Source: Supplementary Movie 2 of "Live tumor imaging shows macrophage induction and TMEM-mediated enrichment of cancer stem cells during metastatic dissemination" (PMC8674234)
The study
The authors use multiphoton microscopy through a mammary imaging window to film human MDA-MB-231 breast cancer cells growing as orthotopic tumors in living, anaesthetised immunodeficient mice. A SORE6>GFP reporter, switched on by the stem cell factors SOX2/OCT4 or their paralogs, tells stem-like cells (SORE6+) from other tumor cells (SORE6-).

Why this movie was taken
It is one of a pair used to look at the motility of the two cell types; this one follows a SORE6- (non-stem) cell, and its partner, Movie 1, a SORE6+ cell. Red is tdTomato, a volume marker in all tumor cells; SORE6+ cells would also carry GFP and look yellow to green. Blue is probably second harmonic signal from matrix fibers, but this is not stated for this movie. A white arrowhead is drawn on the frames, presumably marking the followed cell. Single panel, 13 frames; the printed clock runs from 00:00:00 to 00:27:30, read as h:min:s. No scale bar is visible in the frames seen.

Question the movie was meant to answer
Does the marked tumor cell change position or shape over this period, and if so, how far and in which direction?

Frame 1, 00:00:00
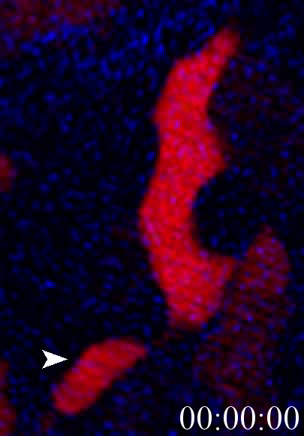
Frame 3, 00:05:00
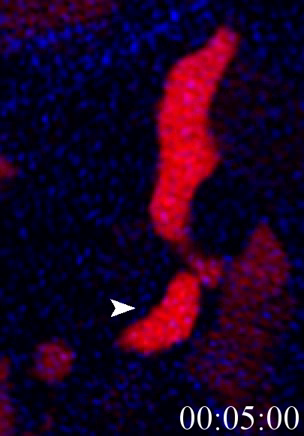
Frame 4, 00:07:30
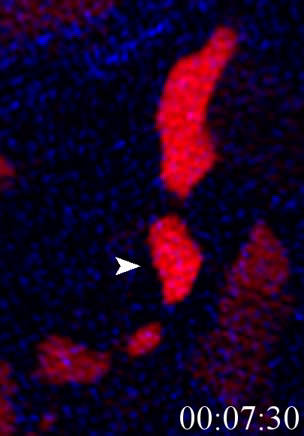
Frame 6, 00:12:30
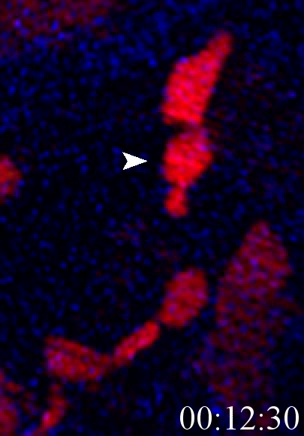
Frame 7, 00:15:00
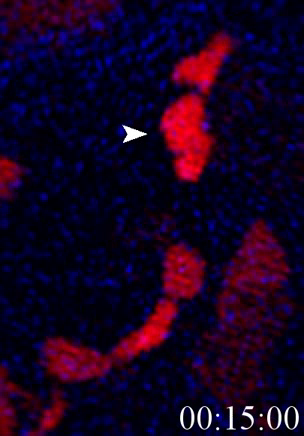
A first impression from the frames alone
Successive tumor cells take on the same outline at the same place, as if moulded by a fixed space. Seen: the chain's mid-part in frames 9-11 shows nearly the same bend that the marked cell showed there in frame 3. The leading body in frames 10-11 has a side shoulder and an angled tip that closely match the neighbor's remnant at the same spot in frame 7. Known: confined cells fill and copy the shape of their channel. Inference: part of the shape change that reads as cell behaviour may be set by a pre-existing conduit (vessel, lymphatic, matrix cleft or earlier cell track). The smooth 'amoeboid' outline would then partly report the space. The notes infer a shared path from positions; repeated outlines are stronger evidence for walls.

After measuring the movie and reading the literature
One tumor cell matched another's outline locally
In one movie of a living mouse tumor, one cancer cell followed another along the same curved route and, only at the far end, came to nearly the same outline the first had there, while along most of the route their widths differed, so a shared tissue gap is possible but was not tested.

The decisive test for a tissue conduit, labelled walls or vessels with a dense z-stack, cannot be run on this movie. The test that could be run, whether place or cell sets width, came out against a rigid mould.

What is seen is narrower than the reader proposed. Red, non-stem tumor cells move in single file along a bent route. From frame 4 the marked cell lies 98-100% inside the outline its neighbor had in frame 1, but small sideways shifts fit too. A close outline match occurs at one place, the far tip, for the one follower that reached it, in two of five frames. The neighbor had kept its shoulder and angled tip there for at least 10 minutes. The follower's front differed beforehand: best-aligned overlap was 0.52-0.66 in frames 4-8, although 0.70 in frame 3. It then rose to 0.83 at frame 11 with almost no shift, and fell to 0.76 at frame 12. In the shoulder region, overlap with the neighbor's frame-5 outline is 0.87-0.89 and 0.90-0.94 in frames 10 and 11 under five threshold rules, so neither threshold nor saturation makes the match. The frame-7 comparison named by the reader is weaker (0.72-0.88), and the bend match is modest (0.52-0.74 in frames 9-11).

Elsewhere the match fails. In rows 96-160 overlap is only 0.26-0.61, and the left edges lie up to 28 px apart. Widths at the same place are unrelated (r=0.01), width is better predicted by body region (0.68) than by position (0.26), and a thin neck travels where the neighbor was broad. The right edge agrees better, within 1.2-6.4 px on average in rows 48-144.

My reading, about even odds, is a compliant gap that guides the path and limits mainly one side and the end. That is untested. Guidance along one surface or fiber explains one-sided agreement nearly as well. An identity error is also possible: between frames 7 and 8 the neighbor's remnant vanishes while the marked cell's slice grows by about a fifth, and then the tip would match itself. I think it unlikely, because the boundary is gone and large backward motion would be needed.

There is no independent repeat; Movie 7 is the same cells, and three others opened gave no test. The paper shows these cells in Fig. 2a, S4a and S4c, all viewed, for speed and lack of protrusions; repeated outlines are not discussed. The nearest opened paper shows mutual adjustment of cells and walls in engineered collagen tracks. What remains is one modest, local in vivo example.

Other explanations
(a) Contact guidance along a surface or fiber without enclosing walls, about 30%. For: agreement is mostly one-sided (right 1.2-6.4 px, left up to 28 px); same laboratory reports thin-fiber streaming. Against: two-sided match at the tip in frames 10-11; no fiber seen along the route, though the blue channel is noisy.
(b) Identity error or merger, about 12%: the frames 9-12 body includes the leader's frame-7 remnant and so matches itself. For: 2.5 min gaps; between frames 7 and 8 the marked slice grows from 3116 to 3763 px and integrated red from 563 to 736 while the remnant (266) vanishes; brightness cannot separate the cells. Against: the dark boundary is absent at y~90 in frame 8; the remnant would have to move about 58 px backward. Not excluded, and it would remove the main match.
(c) Chance or ordinary front shape, about 5%: frame 3 already scores 0.70 by best translation, but frames 4-8 score 0.52-0.66.
(d) Single-plane effects, about 3% alone: z-step 5 µm, one plane shown; z-drift could cause width loss and possibly the leader 'emptying'.
(e) Perfused vessel flow: very unlikely at about 1.7 µm/min (my estimate); Fig. S4c labels the cell away from blood vessel. A lymphatic or unperfused lumen is a version of the main explanation and untested.

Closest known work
Nearest opened: PMC9110550 (opened, passages). Same: tumor cells in tracks, with mutual adjustment of cell and wall; it cites in vivo linear spaces 2-30 µm wide, widened by tumor cells. Differs: engineered collagen tracks, HT1080 cells; successive outlines not compared in the passages read. What is left as new: one in vivo example of a follower's front coming to the leader's earlier outline at one place.
PMC8234170 (opened, passages), same laboratory: in vivo streaming on <3 µm fibers and nuclear deformation without restricting pores. Same: fast streaming breast tumor cells. Differs: favours fiber guidance.
PMC6176993 (opened, passages): intravital breast cancer invasion along stromal structures (abstract). Differs: collective invasion; outline copying not found.
PMC13117676 (not opened, abstract): cell trains in one-cell-wide microchannels, in vitro.
PMC3908591 (could not be opened): multicellular streaming in human breast tumors; cited by the authors; might already show this.

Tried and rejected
Whole-route moulding: rejected, the match is local. Width fixed by place: rejected (r=0.01; R2 0.26 against 0.68). In frames 8-12 position is no better even for the right edge (0.47 against 0.50 body fraction). The third cell does score higher for position in width (0.60 against 0.41), but it hardly advances, so this is weak; the leader's 0.84-0.91 is uninformative for the same reason. Fixed constriction: rejected, the neck moves. Containment: weak. Right-edge lag test: r=0.46 and 0.60 at zero lag, but 8% of lags do as well; marked-third width r=0.17, left -0.38. Edge offsets depend partly on a hand-placed centerline. Collagen sheath: not seen, though bright fibers at upper left show it could be detected. Brightness as identity: uninformative. Threshold or saturation as the cause of the tip match: rejected. First registration script failed, redone.

